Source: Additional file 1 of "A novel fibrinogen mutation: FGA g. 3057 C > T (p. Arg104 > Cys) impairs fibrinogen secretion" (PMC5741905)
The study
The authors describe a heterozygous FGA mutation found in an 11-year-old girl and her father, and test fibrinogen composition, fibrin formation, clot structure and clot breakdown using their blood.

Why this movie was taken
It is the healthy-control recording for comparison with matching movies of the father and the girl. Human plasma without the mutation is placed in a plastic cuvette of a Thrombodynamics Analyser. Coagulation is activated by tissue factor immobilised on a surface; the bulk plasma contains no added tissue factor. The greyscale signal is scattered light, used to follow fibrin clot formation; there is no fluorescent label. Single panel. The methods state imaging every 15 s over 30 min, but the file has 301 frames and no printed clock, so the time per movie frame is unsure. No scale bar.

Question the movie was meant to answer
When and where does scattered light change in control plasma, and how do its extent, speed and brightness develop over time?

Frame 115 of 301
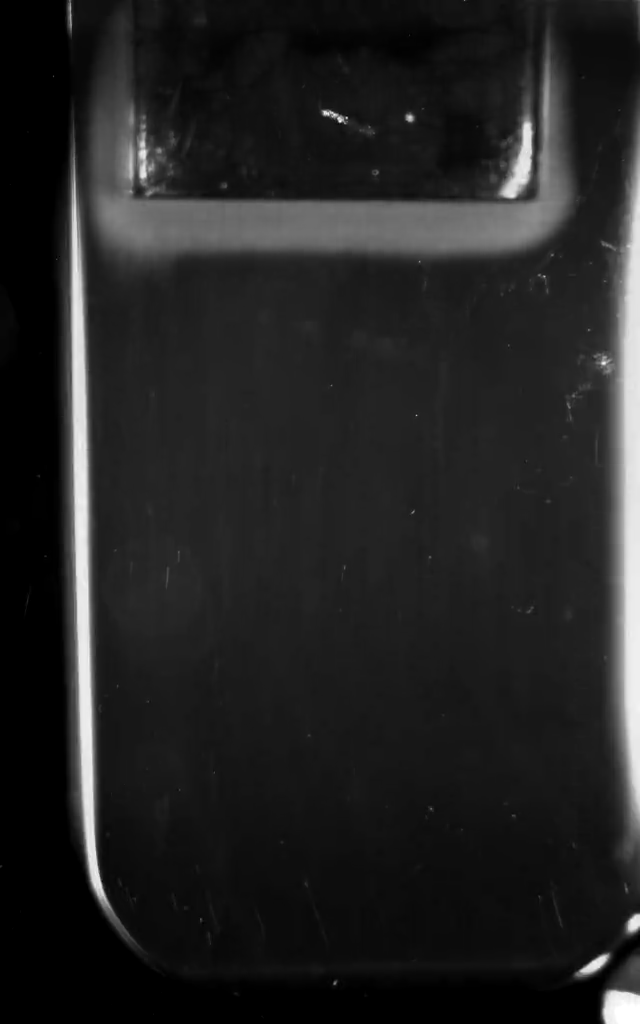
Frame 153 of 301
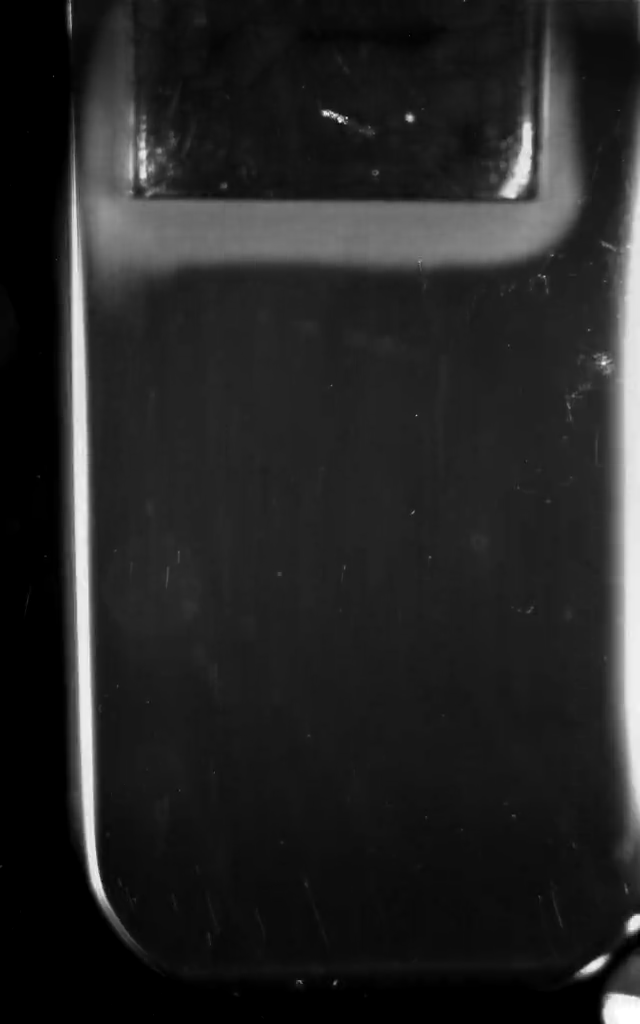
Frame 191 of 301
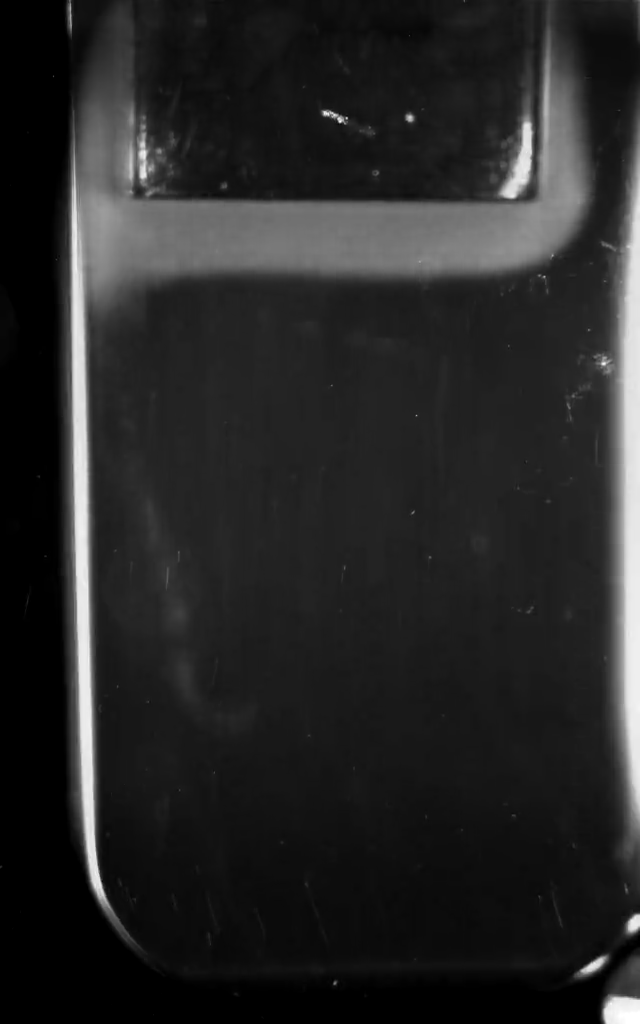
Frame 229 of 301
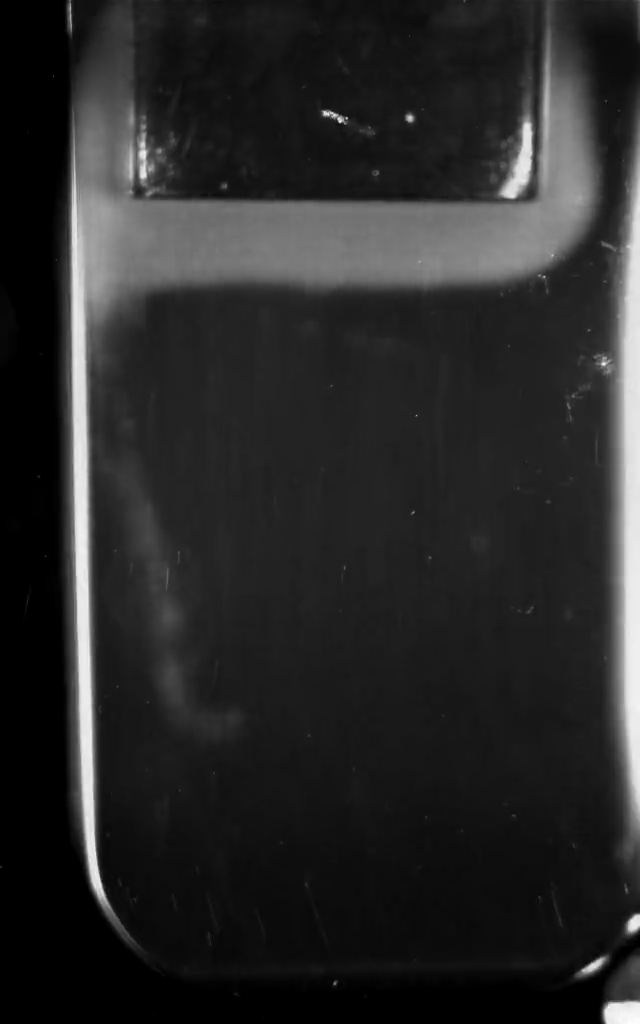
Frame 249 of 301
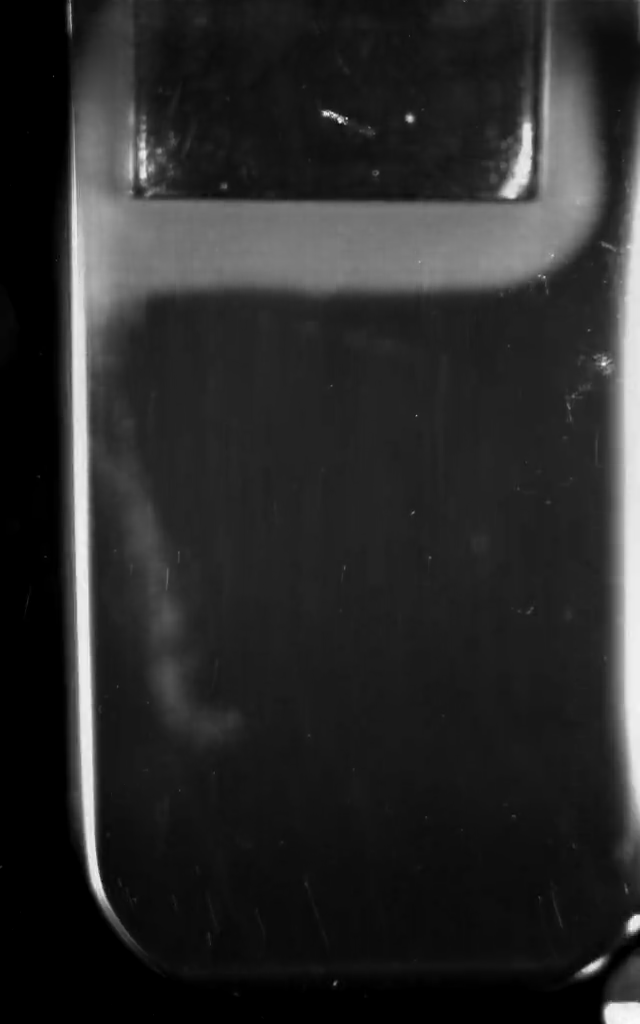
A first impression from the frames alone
A long fibrin-like strand appears along its shaft and far end first, then joins back to the insert clot. Seen: faint fragments appear far from the insert from about frame 140. By about frame 163 they form an oblique shaft with a curved end, while the stretch between shaft and corner bulge is still empty or fainter; it fills in later. Over these few frames the visible trace covers more distance than the main front has covered in the whole movie, so it is not an ordinary front growing out of the bulge. Inference: the whole path was probably primed earlier with a weak dose of activator (convected IXa, Xa or thrombin, or a wake left by a moving procoagulant particle) and crossed the polymerisation threshold almost together after a long lag. The far end appearing first could mean that it received more activator or started earlier. This is striking in a control plasma. Debris or a trailing fibre that only gradually becomes visible is not fully excluded.

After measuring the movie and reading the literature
A separate clot thread drifts in control plasma
In the one healthy-control recording, a thread of clot-like scattered light appears in open plasma away from the activating surface, first along its middle and then at its hooked tip, drifts sideways as it brightens and only later joins the main clot; it is most likely a known "spontaneous" clot drawn out by slow fluid motion, but the cause was not tested.

In this assay clotting should start on the tissue-factor insert and move into the plasma as a front. In the control movie it also starts elsewhere. With early frames subtracted, the plasma on the later strand path is empty until about frame 120; a faint streak then appears some 300 px below the front and lengthens. Neighbouring plasma gave 0 of 27 false onsets, so this is real scattered light.

The order is not quite as first read. Mid-shaft is first, frames 123-143 from y 550 to 690; the upper shaft follows at about 150 and the hooked tip at about 150-180. The stretch up to the corner bulge is last, at about 168-208. "Detached first, joined later" stands; "far end first" does not. The downward sequence holds only for the faintest signal and is lost at higher thresholds. The first piece sits on the rim of a static smudge.

The strand also moves. Lower-shaft patches slide left by 27-42 px from frame 150 to 280 and slow down. It is not one-sided growth: 1203 of 2892 strand pixels lose over half their signal within 35 frames, while 0 of 15600 main-clot pixels do over 130 frames, and the insert and window marks stay put. This speaks against a wall scratch and for soft new gel in plasma that still flows.

Both other movies contain clotting foci away from the insert. In the proband one grows while it travels about 250 px and then stops; the father's moves clearly only while faint. A hooked thread is seen in 1 of 3 movies.

The best explanation, at about 65%, is spontaneous clotting drawn out by convection. The kind of event is known in this assay: PMC3909194 reports it in many patients and 1 of 35 healthy donors, mostly dependent on factors IXa and XIa; PMC7259734 produces it with microparticles. The plasma here was platelet-poor and frozen, so residual platelets or their particles are a plausible seed. Seed, pathway and stretching by flow are inference: no inhibitor, tracer or repeat exists. A plume of activator from the insert corner remains possible but sits badly with the late gap. A speck wake has one overlap (frames 14-24) that the drift makes unlikely.

The source paper does not mention this in the text read, and none of its five figures shows the assay. What is left as new is a shape and its drift, once. The practical point is that this one control recording is probably not free of spontaneous clotting.

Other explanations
1. Activator (thrombin, Xa, IXa) carried down from the insert's left corner in a convective plume; about 18%. For: the strand points to the left corner bulge, which itself reaches down. Against: the part nearest the bulge joins last; foci occur in 2 of 2 other movies with no visible link to the insert. 
2. Wake of a falling procoagulant speck; about 6%. For: a faint speck at frames 14-24 runs (179,499), (196,567), (199,611), (203,658), within about 6 px of the first strand position. Against: the strand moves, so a wake would hardly stay put for 100 frames; brighter specks on three other paths leave nothing. That last point is weak, as specks may lie outside the plasma: one runs at frame 70 over a spot already gelled (79 grey levels above start).
3. Contact activation at a wall scratch or smudge; about 5%. For: first signal at a smudge rim. Against: the strand leaves that place (signal at 196,565 goes 4.9 to 0.2 by frame 150).
4. Debris or fibre slowly becoming visible, or codec artefact; about 5%. Against: continuous widening and brightening; empty control band.
5. Ordinary outgrowth of the bulge; about 1%: the middle precedes the gap.

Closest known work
PMC3909194 (opened in part), the nearest: same assay; spontaneous clots far from the activator in patient plasma and in 1 of 35 healthy donors; added IXa or XIa gives distinct centres, and blocking IXa or XIa prevented or strongly reduced them in the cases tested. Same: detached clotting in the bulk, rare in healthy plasma. Differs: separate centres; no drifting thread in the passages read.
PMC7259734 (opened in part): same assay; added microparticles cause clotting centres in the volume. Same: bulk centres away from the activator. Differs: titrated microparticles; no strand or moving clot in the passages read. 
PMC5501595 (not opened): clot and lysis fronts in a thin plasma layer; abstract opening names no strand.
Left as new: only the thread shape and its drift, in one movie.

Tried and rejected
Automatic speck tracking as a flow map: only 3 tracks, and a bright speck crosses gelled clot, so specks are not safe tracers. Speck wake as cause: partial overlap, made unlikely by the drift. Far end first: rejected by onset rows. A true downward wave of about 6.4 px per frame: kept only as a low-threshold result, since it vanishes at thresholds of 3 and over. One-sided growth posing as drift: tested by vacated pixels and rejected. Camera drift: rejected. Peak tracking of the father's focus failed and was redone by centroid. Micrometres and minutes: not possible without scale and clock.

